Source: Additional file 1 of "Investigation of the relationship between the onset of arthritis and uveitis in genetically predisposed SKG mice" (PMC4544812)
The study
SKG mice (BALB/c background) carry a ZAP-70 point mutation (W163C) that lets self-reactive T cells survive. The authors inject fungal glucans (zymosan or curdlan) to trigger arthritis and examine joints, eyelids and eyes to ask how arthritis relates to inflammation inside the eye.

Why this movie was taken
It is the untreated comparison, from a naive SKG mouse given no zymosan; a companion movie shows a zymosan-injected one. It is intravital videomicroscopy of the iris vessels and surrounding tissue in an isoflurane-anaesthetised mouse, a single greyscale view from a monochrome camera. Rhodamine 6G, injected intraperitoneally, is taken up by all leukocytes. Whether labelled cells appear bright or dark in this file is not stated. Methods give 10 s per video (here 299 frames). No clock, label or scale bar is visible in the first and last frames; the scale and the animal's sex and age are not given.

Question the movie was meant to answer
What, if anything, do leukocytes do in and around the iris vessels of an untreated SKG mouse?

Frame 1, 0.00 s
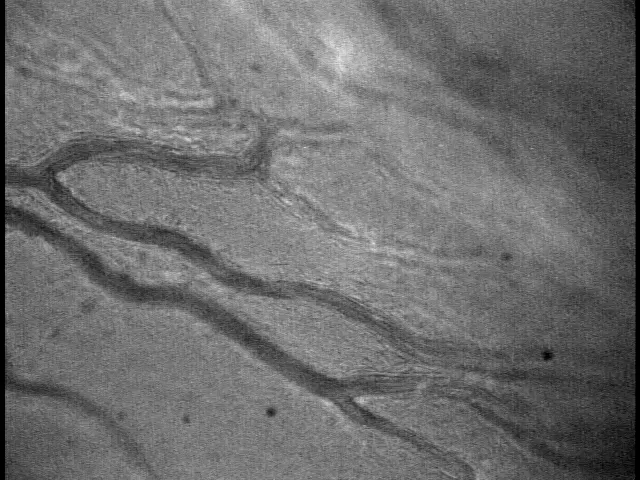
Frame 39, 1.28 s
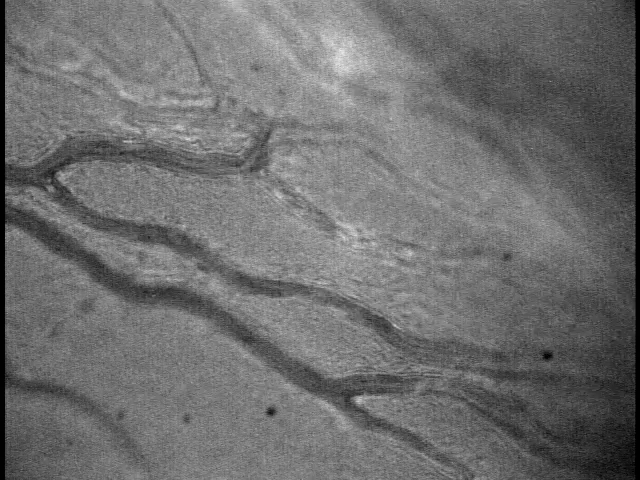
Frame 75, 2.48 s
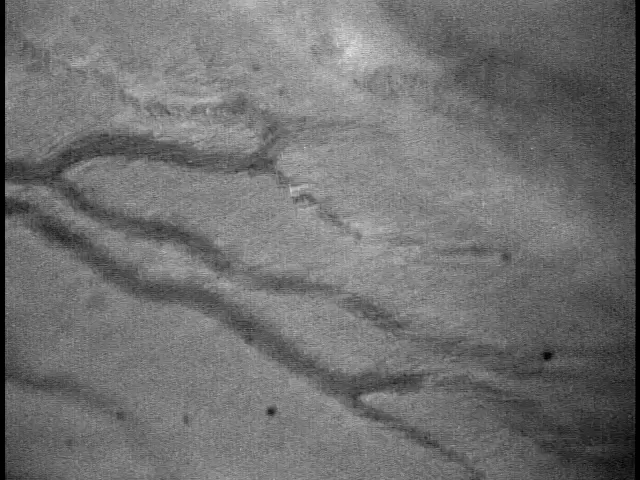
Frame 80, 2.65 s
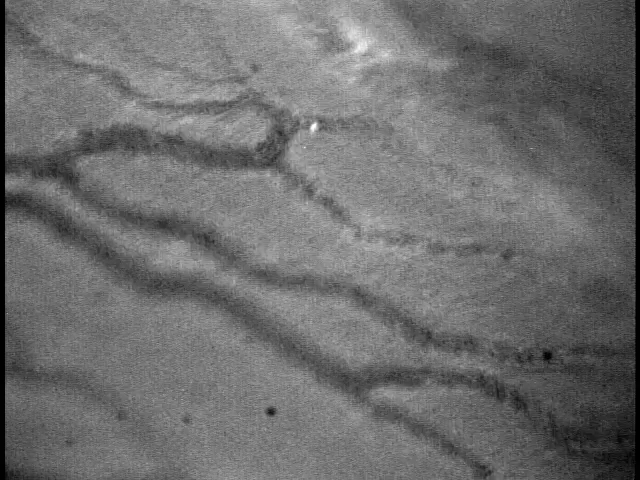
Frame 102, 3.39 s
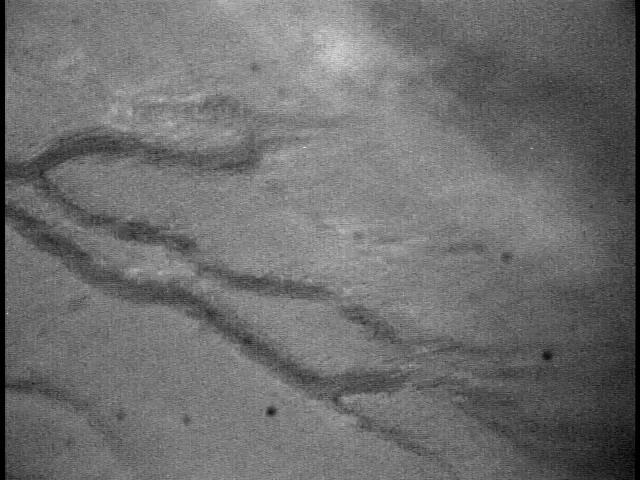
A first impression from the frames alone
The naive control field contains only outward-flowing vessels, so its quiet walls may reflect vessel type. Seen: streaks and bright bodies run from the trunks into the branches in every large vessel whose flow can be read. Established: leukocyte rolling and adhesion occur mainly in venules. Inference: these vessels are probably arterioles, so the lack of held cells does not show that naive SKG iris venules are quiet. Part of the contrast with the zymosan movie could come from vessel type and not treatment.

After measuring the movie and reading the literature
Control field shows only outward-branching flow
In the one published film of an untreated mouse iris, blood flows outward at all four visible forks, as it does in arterioles, so its clean vessel walls cannot show that the venules, where white cells normally stick, are quiet.

Leukocytes normally stick in venules and hardly at all in arterioles (PMC5438556). A film meant to show quiet iris vessels therefore tells us about leukocyte sticking only if it includes venules. The first reader suspected that this one does not.

Three things cannot be tested here: vessel identity by a wall marker, other naive films, and the raw counts by vessel. One test came out partly against a simple vessel-type story and is given below.

The flow itself is clear. With drift and breathing corrected and each vessel straightened, bright bodies run from trunk to branch. After static walls are removed, six segments of the main vessels flow outward in ten of ten time blocks, at 7-19 pixels per frame, far above shuffled frames. A cruder first pass had a few discordant blocks. Thin vessels at the upper tip also run outward, one less consistently, and one runs leftward against its parent's rightward flow, so drift is not the cause. Single bodies can be followed for up to 29 frames. Four of four visible forks diverge. A faint vessel at lower left has no fork and is weakly measured.

The zymosan film is the only comparison. Its large clean vessel flows rightward and shows no compact held blob in 27 windows. Two neighbours flow leftward and show them in 20 and 27 of 27 windows. This fits a clean arteriole beside loaded venules, but no fork identifies them. Against a simple rule, two thin vessels in the same film converge and drain leftward, yet hold none. That makes held cells present in two of four leftward vessels and none of one rightward vessel. Speed or calibre could matter as much as vessel class.

So the observation is confirmed for every vessel that could be read. That the naive vessels are arterioles is likely from branching alone. That part of the paper's treatment effect reflects vessel type is not shown. The authors counted masked, in three regions of both eyes, in 12-18 mice per group, and their treated curves change over weeks. They plot density per vessel area without vessel class, but bias would need the vessel mix to differ by group. Their naive rates are also low enough that, at an assumed scale, a clip of this area would often show nothing whichever vessels it held.

What remains is a modest caution about one illustrative control, built on a known rule. Scoring fork direction in archived naive films and comparing only draining vessels of similar calibre and speed would settle it.

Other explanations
Rivals 1 and 4 can be true together with the best explanation.
1. Naive iris is truly quiet; vessel type adds nothing needed. About 50%. For: the naive cohort rates are low (about 20-30 adherent per mm2, 100-200 rolling per mm2 per minute, read by eye from Fig. 3). At an assumed 0.5-1 micrometre per pixel, the roughly 18,600 px2 of naive vessel would be expected to show under one of either in 10 s in average naive vessels. Against: nothing in the film; it cannot test it.
2. Vessels are venules with diverging anastomoses. About 15%. For: slow, streaky flow like zymosan B. Against: 4 of 4 forks diverge, none converges.
3. Direction is aliasing or motion artefact. About 2%. Against: bodies followed up to 29 frames, opposite image directions in one field, shuffle nulls.
4. Flow speed or calibre, not vessel class, decides where cells are held. About 30%. For: D and E drain but are fast and narrow and hold none. Against: naive M (+12) is as slow as zymosan B (-11) yet has none; treatment differs too, so this is not decisive.

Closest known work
PMC5438556 (opened, passages): adhesion restricted to postcapillary and collecting venules, arterioles and capillaries supporting little or none. Same: the rule used here. Differs: not iris, not SKG, not about choosing a control field.
PMC3392808 (opened, passages): earlier iris study with the same assay, counting per vessel segment; searches for 'venule' and 'arteriole' returned no passage separating them. Differs: another uveitis model.
PMC3610295 (search opening only).
What is left as new is only the application: 4 of 4 forks diverging in this published naive clip. I found no paper scoring flow direction in iris films, in a title-and-abstract search.

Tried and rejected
Phase-correlation registration was replaced by windowed cross-correlation. Two held-cell detectors fired on bright walls, including clean zymosan A, and were replaced by a compact-blob test, later split into interior and edge-touching detections. The split matters both ways: in zymosan C 68 of 121 detections touch the edge, so edge contact alone does not prove a blob is false. The first velocities in zymosan B, C, D and E were mixed with near-static structure and were re-measured. The BL centre line was refitted. The L body in frames 275-290 locked on weak signal and is not used. My earlier wording that held cells 'sort by flow direction' was dropped: the count is 2 of 4 against 0 of 1.

